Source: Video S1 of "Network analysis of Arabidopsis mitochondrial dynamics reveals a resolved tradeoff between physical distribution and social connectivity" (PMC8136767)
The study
The authors film mitochondria in single hypocotyl cells of living Arabidopsis thaliana seedlings, track them individually, record which ones come close to each other, and compare this with computer simulations of moving mitochondria.

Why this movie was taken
It is the representative example of the basic recordings, from a wild-type seedling about 5 days old carrying mitochondrial-targeted GFP. Green is GFP in mitochondria. Red is chloroplast autofluorescence, collected in the same channel as propidium iodide, which stains the cell wall. Whole seedlings were mounted in water and imaged by laser scanning confocal microscopy. The view is a single panel cropped to one cell, showing a thin, nearly flat slice of cytosol near the cell surface, so mitochondria can enter or leave the imaged plane. The printed clock runs from 0 to about 230.6 s over 120 frames, about 1.9 s apart. Scale bar 10 µm.

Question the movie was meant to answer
How do individual mitochondria move and position themselves within one cell, and how do they encounter each other over time?

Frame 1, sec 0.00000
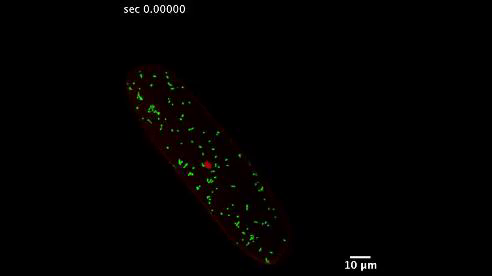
This hypocotyl epidermal-type cell keeps its mitochondria as a dispersed population of separate organelles rather than one connected network. Mitochondrial GFP marks roughly a hundred dots and short rods, mostly about a micrometre long, spread from end to end of a cell some 120 µm long. In elongated plant cells generally, a large vacuole presses the cytosol into a thin layer beneath the wall, so the mitochondria here probably share a nearly two-dimensional space. In other work, myosin motors carry plant mitochondria along actin filaments, with added cytoplasmic streaming and pauses. Because each mitochondrion may hold only part of the mitochondrial genome, meetings matter: they allow fusion and exchange of DNA and proteins. Spreading out, in turn, distributes ATP supply and metabolism through the cell. The recording probes how motion serves both needs.

At the start, most mitochondria stand a few micrometres apart, but several tight groups lie near the flanks and toward both ends. These could be meetings, cytoplasm-rich pockets or traffic on shared actin tracks, and touching signals do not prove fusion. The single bright chloroplast, seen by autofluorescence, has several mitochondria beside it, possibly held there or just passing. One frame cannot show which mitochondria are moving.

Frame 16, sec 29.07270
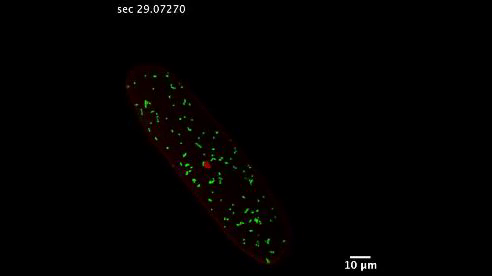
The mitochondria move very unequally, and most of them are nearly still: about seven in ten of the well-separated ones shift less than 0.5 µm between successive frames, while a minority travel. Neighbours therefore change although the population stays dispersed. One lone mitochondrion on the flank above the chloroplast, and another at the cell's lower tip, hold position for all 29 s. Because so many stay still beside moving ones, the whole cytosol is not streaming together; tethering or lack of motor engagement is the likely cause.

Along the opposite flank, mitochondria bunch by about 10–19 s, string out into a file at 23 s, regroup briefly a few micrometres nearer the tip, then loosen, as expected if they share an actin bundle, though actin is unlabelled. The large upper group mostly breaks up by 29 s, leaving one compact remnant, while a new gathering forms in the lower third. Such groups give repeated chances for contact, but fusion cannot be resolved here.

One mitochondrion stays against the immobile chloroplast throughout, favouring attachment over passing for that one; others nearby are replaced or rearranged.

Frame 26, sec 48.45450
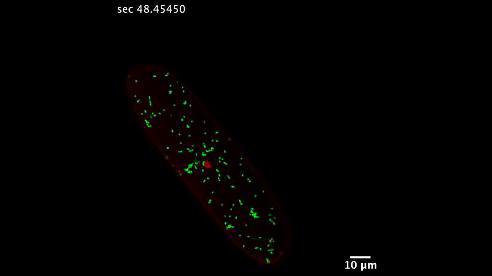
The mitochondria now show that gatherings can outlast the movement around them. The group in the lower third stays packed for the whole 19 s and, after about 39 s, shifts roughly 3 µm toward the chloroplast while remaining together. That suggests shared drag, a common actin bundle or a moving cytoplasmic pocket rather than chance overlap, though membership cannot be followed securely.

Along the flank beside the chloroplast, a loose group tightens by 35–39 s, then extends into a slanting file toward the chloroplast. Near the lower tip, mitochondria line up in files at 43–45 s, and by 48 s a row crosses the cell, consistent with traffic on differently oriented tracks. The group just below the chloroplast, by contrast, disperses, so contact time varies widely.

The two parked mitochondria and the chloroplast-associated one still hold position at 48 s, strengthening the case for tethering. Long-lasting groups prolong contact among a few neighbours, while travellers probably bring in new partners.

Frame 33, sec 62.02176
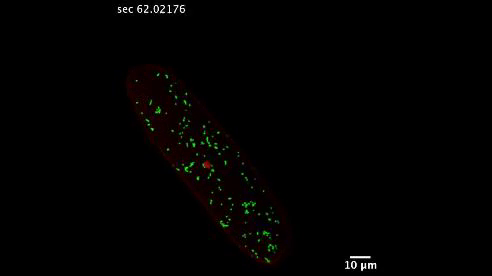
The mitochondria now show that a long-lived gathering can come apart abruptly. The packed group in the lower third, present since about 29 s, creeps a few micrometres further toward the chloroplast until 58 s, then opens within about 2 s into a loose, branched arrangement. This separation suggests that many of its members had stayed distinct rather than fusing into one body. Renewed motor pulling along diverging actin tracks could open it, as could local cytoplasmic flow.

Beside the chloroplast, mitochondria join into a nearly continuous file by 52–54 s, which breaks up and shortens by 62 s. Near the lower tip, the cross-cell row becomes a loose cluster, then curved files, then two gatherings. Toward the upper end, a compact group has formed by 54 s and persists.

The parked tip mitochondrion holds, and the lone flank one shifts about 1 µm. The chloroplast-associated mitochondrion keeps its place until 58 s; the fainter signals touching the plastid at 60–62 s lie at other points on its edge, so it has probably let go or left focus after about a minute of contact. Contacts thus form and dissolve around a few long-stationary organelles.

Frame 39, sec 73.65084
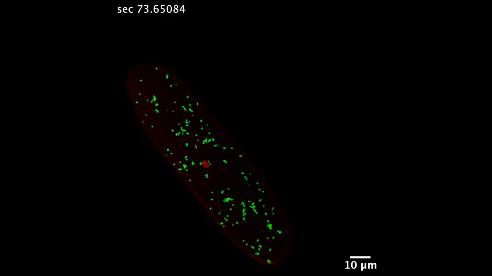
The mitochondria near the lower tip convert loose gatherings into traffic and back again within seconds. The two gatherings there stretch toward each other into a broken line by 68 s, join as a curved file roughly 13 µm long at 70 s, then shorten into a compact knot, with a smaller group beside it, by 74 s. Shared actin bundles probably guide the file, and stalling where tracks meet could pack the knot, though some members may have left focus.

The opened group in the lower third keeps separating along diverging lines, ending as two files. One arm detaches after 70 s, travels about 6–7 µm toward the chloroplast and its flank in 4 s and becomes part of a bright, elongated patch. That speed favours active transport or streaming over diffusion. The upper compact group holds until 70 s, then also opens into a string.

The flank and tip mitochondria stay nearly parked, and another mitochondrion now lies beside the flank one, so even a stationary organelle gains partners. Around them the population is livelier than at first: only about half of the well-separated mitochondria now stay within 0.5 µm from one frame to the next. Signals still touch the chloroplast, but their positions change, weakening the case for one permanently tethered mitochondrion.

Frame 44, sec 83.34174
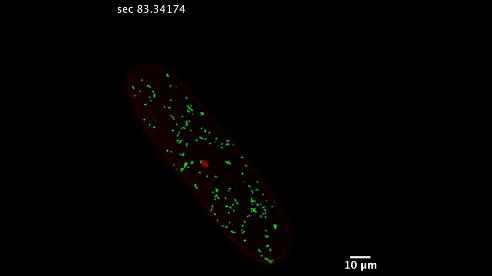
The mitochondria repeatedly switch between packed and strung-out states, so many of the meeting places seen here last only seconds. Of the two files in the lower third, one bunches at 75 s and comes apart by 77–79 s. The other packs, then lengthens by 81 s into a file of about 10 µm ending in a knot. This favours pausing and resuming along a shared actin track, though cytoplasmic flow could also do it. The elongated patch beside them thins into a line, then breaks into separate mitochondria by 83 s, again arguing against lasting fusion of the whole group.

The knot near the lower tip swells at 75 s, then loosens as its mitochondria drift about 7 µm away from the tip. Near the upper end, the string travels about 6 µm toward that end, as a nearly straight file that starts to bend by 83 s. The parked tip mitochondrion is joined by a row around 79–83 s, so staying still does not isolate it. The flank pair and a signal at the chloroplast's edge persist.

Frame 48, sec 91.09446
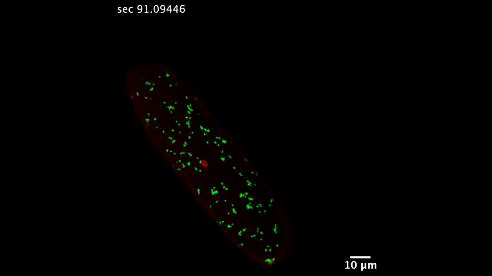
The mitochondria now gather into small groups in several parts of the cell at once, while other groups dissolve. This suggests local capture or stalling rather than one coordinated flow. The population has also become much more mobile: only about a third of the well-separated mitochondria stay within 0.5 µm between frames, against about seven in ten in the first half minute. More motor engagement or stronger streaming could cause this; recovery from mounting or a response to imaging light is possible.

Below the chloroplast, a loose group packs by about 87 s and stays tight to 91 s, and a neighbouring string shortens into a knot. The file in the lower third splits into separate clumps as its knot creeps about 3 µm toward the chloroplast. At the lower tip, the row collapses by 89 s onto the parked mitochondrion, giving it close neighbours. The branched patch between chloroplast and wall instead separates into individual mitochondria; fusion remains unproven throughout.

A signal still abuts the chloroplast, and a group farther up the cell stays together for all 8 s, so retention continues amid this traffic. Beside the chloroplast, a pocket that held mitochondria until about 54 s remains nearly empty, perhaps because the nucleus, a bulge of vacuole or another large structure now excludes them from this plane.

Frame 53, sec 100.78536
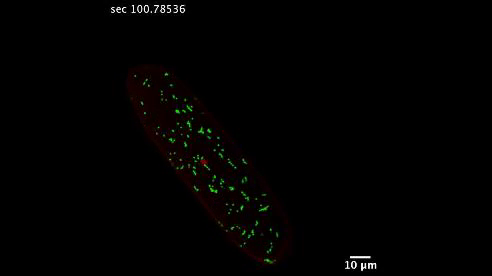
The mitochondria now show one gathering persisting while its neighbours stretch into traffic. The packed group just below the chloroplast stays together to 101 s, about 14 s in all, shifting little, which favours stalling or shared anchoring there. In the lower third, the clumps pack together by 93–97 s, open into a slanting file at 99 s, then break into pieces, again suggesting departure along a shared actin track.

A short string appears between the packed group and the chloroplast by 99 s and reaches the chloroplast's edge by 101 s, probably the same mitochondria travelling about 3 µm in 2 s. On the side toward the upper end, loose rows curve and bunch, and one of them already ends at the plastid. The chloroplast thus gains new neighbours while barely moving; metabolic exchange is possible but untested.

Along the flank opposite the parked mitochondrion, two groups join into a file by 95 s and split again by 101 s. The nearly empty pocket persists between this traffic and the chloroplast, supporting exclusion by a large structure. The tip mitochondrion keeps its close partners.

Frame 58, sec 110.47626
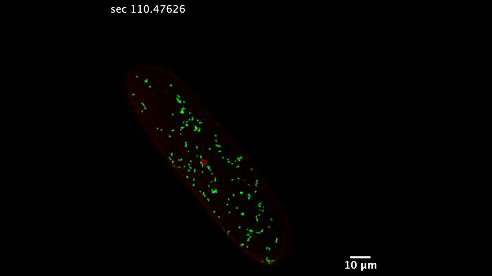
The mitochondria now show that one gathering can both hold and release members. The packed group just below the chloroplast divides into two clumps by about 107 s. One stays compact in nearly the same place to 110 s, while the other shifts toward the wall and strings out into a short file. Local anchoring beside active motor capture could explain this split, although membership is uncertain.

The string that reached the chloroplast moves a little farther by 103 s, then lies along the edge facing the flank until 110 s. It thus pauses there for several seconds rather than passing straight by, which fits weak capture or a stall. The mitochondria on the side toward the upper end were already there and rearrange into short rods by 109 s, so they are not evidence that the string crossed the plastid. A second loose, ring-like group nearby lasts about 4 s, then by 110 s opens into a file leading to the chloroplast, so traffic refreshes its neighbours.

A rod-shaped mitochondrion about 12 µm farther up the cell moves less than 1 µm in all 10 s, and a knot farther up also persists. The tip mitochondrion keeps its close partners. Sustained and passing encounters therefore coexist.

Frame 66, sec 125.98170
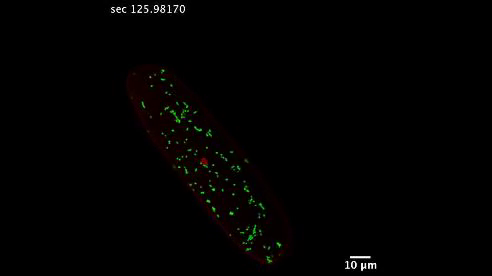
The mitochondria near the upper end assemble into a hub and then leave it, so one site can both collect and redistribute them. Separate clumps and loose neighbours draw into one crowded group by 116–120 s. By 124–126 s it has opened into diverging branches, with a curved file and a small knot on the side toward the chloroplast. Converging actin bundles would explain gathering and departure along lines; a cytoplasm-rich pocket could do the same. Other mitochondria appear at the upper end from 120 s, probably carried there from the string beside the hub.

The anchored clump below the chloroplast elongates by 116 s, divides, then disperses by 126 s. It stayed compact for roughly 25–30 s, so the hold was reversible. Near the lower tip, scattered mitochondria align into a straight file about 8 µm long by 124 s.

A signal remains at the chloroplast's lower edge for the whole interval, barely shifting after 112 s, so some contacts with the plastid last well beyond a simple pass. The tip group persists. The pocket beside the chloroplast still holds only one small, stationary mitochondrion while traffic runs along its rim; because mitochondria did occupy it before about 54 s, whatever excludes them is not a permanent obstacle.

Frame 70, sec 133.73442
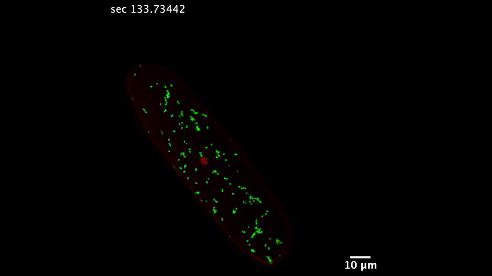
The mitochondria leaving the upper hub now split into separate traffic streams, showing how one crowded site can send neighbours in different directions. One branch packs by 130 s, then stretches into a file by 134 s as its front advances about 8 µm toward the upper end while its rear lags. A front moving at about 2 µm/s suggests motor-driven transport or streaming, and the spread in speeds argues against one rigid or fused mass. The curved file and knot on the chloroplast side join by 128 s, contract into a ring-like group until 132 s, then open toward the rest of the hub. Mitochondria thus regroup with new partners within seconds, without evidence of fusion.

Along the nearby flank, two groups form one file by 130–132 s and bunch by 134 s. The signal at the chloroplast's lower edge is gone by 130 s, after about 17 s there, and another lies at its upper edge by 132–134 s, favouring temporary over permanent contact. The tip group stays. On the flank near the upper end, a rod creeps only about 2 µm in 8 s, so slow drift persists beside fast traffic.

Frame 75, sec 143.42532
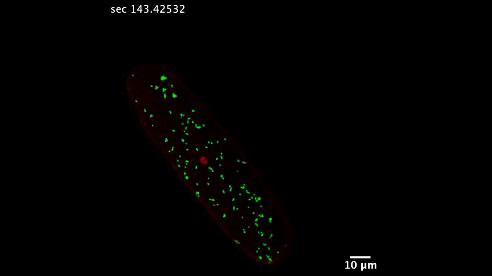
The mitochondria now swing toward dispersal in the upper half of the cell, where large gatherings resolve into many small groups and the mean distance to the nearest neighbour widens from about 2.8–2.9 to 3.2 µm. The hub thins steadily, although one compact knot within it lasts until about 141 s before opening into a short curved row. The lower half as a whole does not become more widely spaced, but near the tip the branched cluster narrows into a column, becomes loop-like at 139–141 s, and separates by 143 s. Different actin-guided departures could produce this, as could local streaming; the separation again argues against wholesale fusion.

The upper end runs against this trend. The convoy there contracts within 2 s, advances about 8 µm toward that end while slowing, and remains compact, probably because its track ends or the cytoplasm crowds. A second knot forms behind it by 141 s.

The chloroplast's upper-edge signal has left by 143 s, supporting passing contact. A flank clump and the tip mitochondria barely move, so dispersal does not mobilise everything.

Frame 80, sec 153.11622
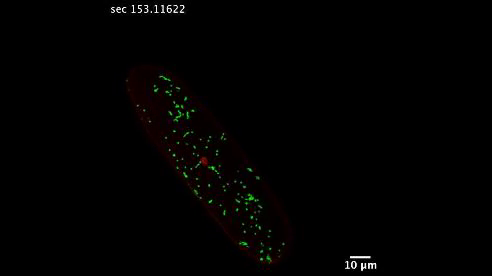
The mitochondria at the upper end reverse much of the recent dispersal: their traffic now turns back toward the hub, which fills again. The knot behind the leading convoy packs by 147 s, then strings out toward the chloroplast, and by 151 s a nearly continuous line of mitochondria links the upper end to the hub. By 153 s the hub is crowded again, while the leading convoy has stretched into a thin file about 6 µm long. The upper end therefore behaves as a turnaround rather than a dead end. Oppositely oriented actin bundles or a streaming loop could return them; in Arabidopsis root hairs, mitochondria turn around along circular actin bundles (PMC3953408), though whether this cell has such bundles is unknown.

In the lower third, another group tightens and holds its place from about 147 s, while the files near the tip scatter. A cluster below the chloroplast moves about 3 µm toward it in 2 s and unrolls into a short file, and another rod reaches its opposite edge. The mitochondrion that had crept along the flank near the upper end now stays within about 1 µm, so creeping and pausing alternate.

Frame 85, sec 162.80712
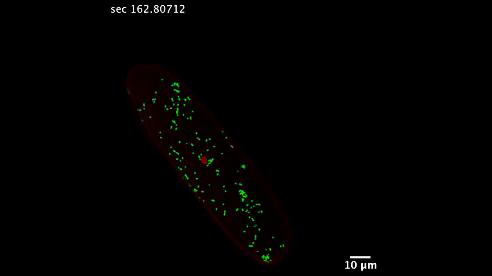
The mitochondria from the upper end continue their return while the hub they refill begins to export again. The leading convoy shortens from a file into a compact group by 159–161 s and ends about 7 µm back from its farthest point. By 163 s the last 12 µm or so of the upper end is almost empty of mitochondria, so this really is a net withdrawal from the cell end, which strengthens the turnaround idea. The hub packs until 157 s, then spreads by 163 s into a long column, with a small group leaving toward the chloroplast. Opposing actin tracks or a streaming loop could sustain this exchange.

In the lower third, the group that had held its place opens into a ring-like arc by 157 s, then repacks and shifts about 4 µm toward the chloroplast. Collective drift with internal rearrangement suggests a moving cytoplasmic pocket or shared track, not a rigid or fused mass.

The cluster approaching the chloroplast reaches it by 157 s; part remains alongside to 163 s while other members separate. This stay could reflect weak capture or simple stalling. The tip group persists and tightens, whereas the nearby flank clump strings out and scatters.

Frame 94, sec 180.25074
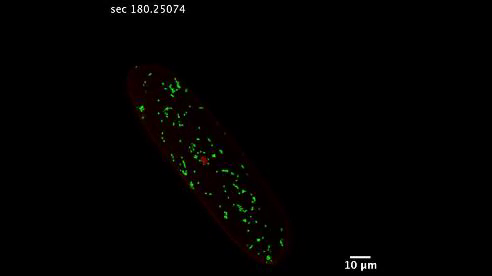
The mitochondria now break up two large gatherings while assembling smaller ones elsewhere, so meeting sites turn over rather than the whole population clustering or scattering. The lower-third group loosens by 167 s, and by 169 s its mitochondria form part of a broken line reaching almost to the chloroplast. This line then separates into short, differently angled files by 180 s. Departure along diverging actin tracks could explain this, as could a streaming strand that forms and dissolves.

The hub's long column divides by about 174 s. Its upper part draws together with the returned convoy, which has stayed in place since about 161 s, and remains crowded, while its lower part spreads. This suggests separate local capture or flow within the former hub. On the flank opposite, scattered mitochondria pull into a tight clump by 180 s, and two bunches build along that same flank nearer the chloroplast from about 174 s.

Most of the cluster beside the chloroplast leaves its edge, while others loosely surround the plastid by 178–180 s. Its stay was therefore temporary, favouring stalling or weak capture. The tip group persists but looks smaller, perhaps from departures or loss of focus.

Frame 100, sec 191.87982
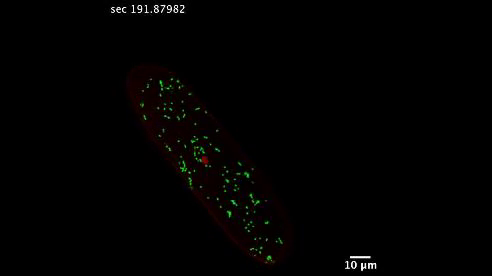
The mitochondria spread out again in the upper half of the cell, while the lower half keeps about the same spacing. The hub stays crowded until 182 s, branches by 184 s, then spreads into a loose arc by 186–188 s; a short file remains at its edge while the other members separate. Diverging actin tracks or local streaming could export them. The tight clump on the opposite flank starts to loosen within 2 s, so it was a brief encounter.

Nearer the chloroplast, the two flank bunches last longer. One stays gathered, while the other stretches along the wall into a file about 5 µm long, suggesting a cortical track. Mitochondria around the plastid rearrange into an arc reaching its edge by 190–192 s, renewing its neighbours.

In the lower third, mitochondria form a curved file at 184 s, bunch by 186 s, then split again, arguing against wholesale fusion. A compact clump nearby shifts only about 2 µm, and the tip group holds, so local retention persists amid dispersal.

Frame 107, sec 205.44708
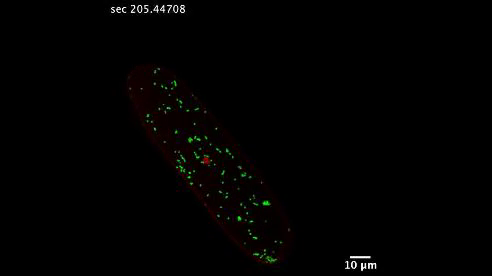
The mitochondria show how traffic can become a meeting site: a file in the lower third crosses toward the wall, then packs up at its far end. Its members form a curved row by 198 s and a straight one about 7 µm long by 202 s, then shorten into a bright clump near that flank by 205 s. The leaders probably stall while followers keep arriving on the same actin track, although streaming into a pocket could do the same. Whether any fuse is unresolved.

A nearby clump stretches at 196 s and repacks about 5 µm farther toward the lower tip. At the tip, the long-standing group gains scattered neighbours and becomes a crowded band by 202–205 s, so its earlier shrinkage was reversible.

The arc at the chloroplast mostly withdraws by 202 s, leaving a short file beside the plastid and a separate clump farther up. The flank file meanwhile breaks into separate mitochondria, while the adjacent bunch persists but loosens. Local crowding thus grows amid dispersal elsewhere.

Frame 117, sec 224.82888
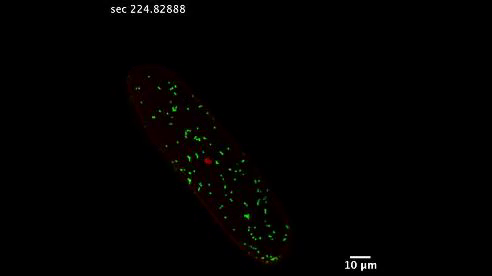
The mitochondria packed at the flank in the lower third come apart again, so that traffic-built meeting lasts only a few seconds. The clump stays tight to 209 s and unrolls along the flank by 211 s. Part repacks as a smaller knot about 4 µm away by 215 s, then spreads into separate rods by 225 s. Meanwhile, mitochondria appear along the formerly sparse flank nearer the tip, probably exported from it. Departure along actin or local streaming could explain this, and the separation again argues against wholesale fusion.

The neighbouring clump behaves differently: it loosens at 211 s, repacks after drifting 3–4 µm, and barely moves from 219 s. Local capture is therefore reversible and differs between nearby sites.

Farther up the cell from the chloroplast, one short file nearly holds position throughout, while the clump beside it opens into a hook. A mitochondrion stays near the chloroplast from 209 s without clearly touching it, so proximity can persist without contact. The tip group also remains, whereas the crowded flank beside the chloroplast thins.

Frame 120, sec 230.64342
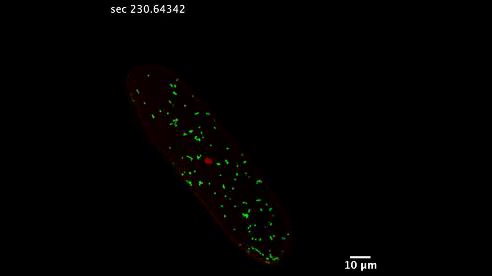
The mitochondria end the recording still mixing transport with retention. One clump toward the upper end stretches by 227 s, travels about 6 µm toward the chloroplast by 229 s, then slows sharply and regroups loosely. More than 1 µm/s followed by a near-stop fits motor pulling or streaming into a place of weaker drive. Farther along, the hook opens into separate rods while the adjacent clump holds its place, so neighbours only microns apart differ in mobility.

The lower-third clump has now barely moved for about 12 s, and an arc of mitochondria near it keeps its shape, perhaps anchored or curving around an unseen structure. Beyond it, scattered mitochondria align by 231 s into a file of about 7 µm leading to the long-standing tip group, which keeps gaining neighbours.

The mitochondrion near the chloroplast remains. Another, which had lain almost still about 5 µm from it, stretches, and by the last frame a rod about 4 µm farther on suggests that it has set off at about 2 µm/s. It ends nearly 4 µm from the first, so this is a parked mitochondrion starting to move rather than a meeting. The population thus stays spread out while encounters continue; fusion was never resolved.

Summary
This hypocotyl cell keeps roughly a hundred separate, GFP-marked mitochondria spread along its length and continually changes their neighbours. In plants generally, myosin motors on actin, streaming and pauses move mitochondria; none of these is labelled here. At 0 s most mitochondria stand apart and are nearly still, with a few tight groups. Mobility then rises: the share of well-separated mitochondria that stay within 0.5 µm between frames falls from about three quarters (0–19 s) to about two fifths (78–97 s), then settles near half. Groups pack, string into files and disperse: a lower-third gathering lasts from about 29 to 58 s and opens within about 2 s, whereas a clump below the chloroplast stays compact for 25–30 s before dispersing by 126 s. Near the upper end, a hub assembles by 116–120 s and exports mitochondria; traffic returns from 147 s and the hub refills by 153 s. The group at the lower tip grows from a lone mitochondrion and persists to 231 s. The cell thus combines transport, local retention and overall dispersal, probably spreading metabolism while allowing contact.

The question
The movie answers partly. It clearly shows dispersed positions (0, 126, 231 s), unequal mobility throughout and fast travel above 1 µm/s (134 and 229 s). Encounters arise when mitochondria share a file, pack at a site or arrive beside a stalled one; they last from about 2 s to more than 25 s for groups (58, 83, 110, 205–211 s). Dispersal repeatedly follows, most clearly in the upper half (143, 192 s), although gatherings remain throughout. The movie does not give secure individual identities through crowded groups or across the focal plane, so partner counts need tracking. It cannot show fusion, DNA exchange or which force drives each movement.

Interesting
1. The lower tip accumulates mitochondria around an initially lone, parked one: a row at 83 s, a group at 126 and 180 s, a band by 205 s. The local GFP signal roughly doubles. The cell end may capture them or be a slow streaming zone; the persistence is clear, the cause unknown. Test: image actin and ER markers, compare many cell ends, and apply latrunculin.

2. Upper-end traffic reverses between about 143 and 163 s, refills the hub and leaves the upper end almost empty. This could reflect oppositely oriented actin bundles or a streaming loop; in root hairs, circular actin bundles turn mitochondria around (PMC3953408). The net return is fairly certain; individual identities are not. Test: photoconvert the convoy, track inert particles alongside, and compare myosin XI mutants.

3. The whole population becomes more mobile over the first minute and a half. Recovery from mounting, a response to imaging light or a normal fluctuation could cause this; one cell cannot separate them. Test: film control cells after different rests and at different laser doses.

4. The chloroplast drifts only a few micrometres at most. One mitochondrion stays against it for about 58 s and a later one for about 17 s, while many others come and go. This fits reversible capture mixed with chance contact. In mesophyll, mitochondria associated with chloroplasts wiggle without needing actin (PMC7935954). Confidence is low with one plastid and a thin plane. Test: measure dwell times in 3D against simulated passing, in light and darkness.

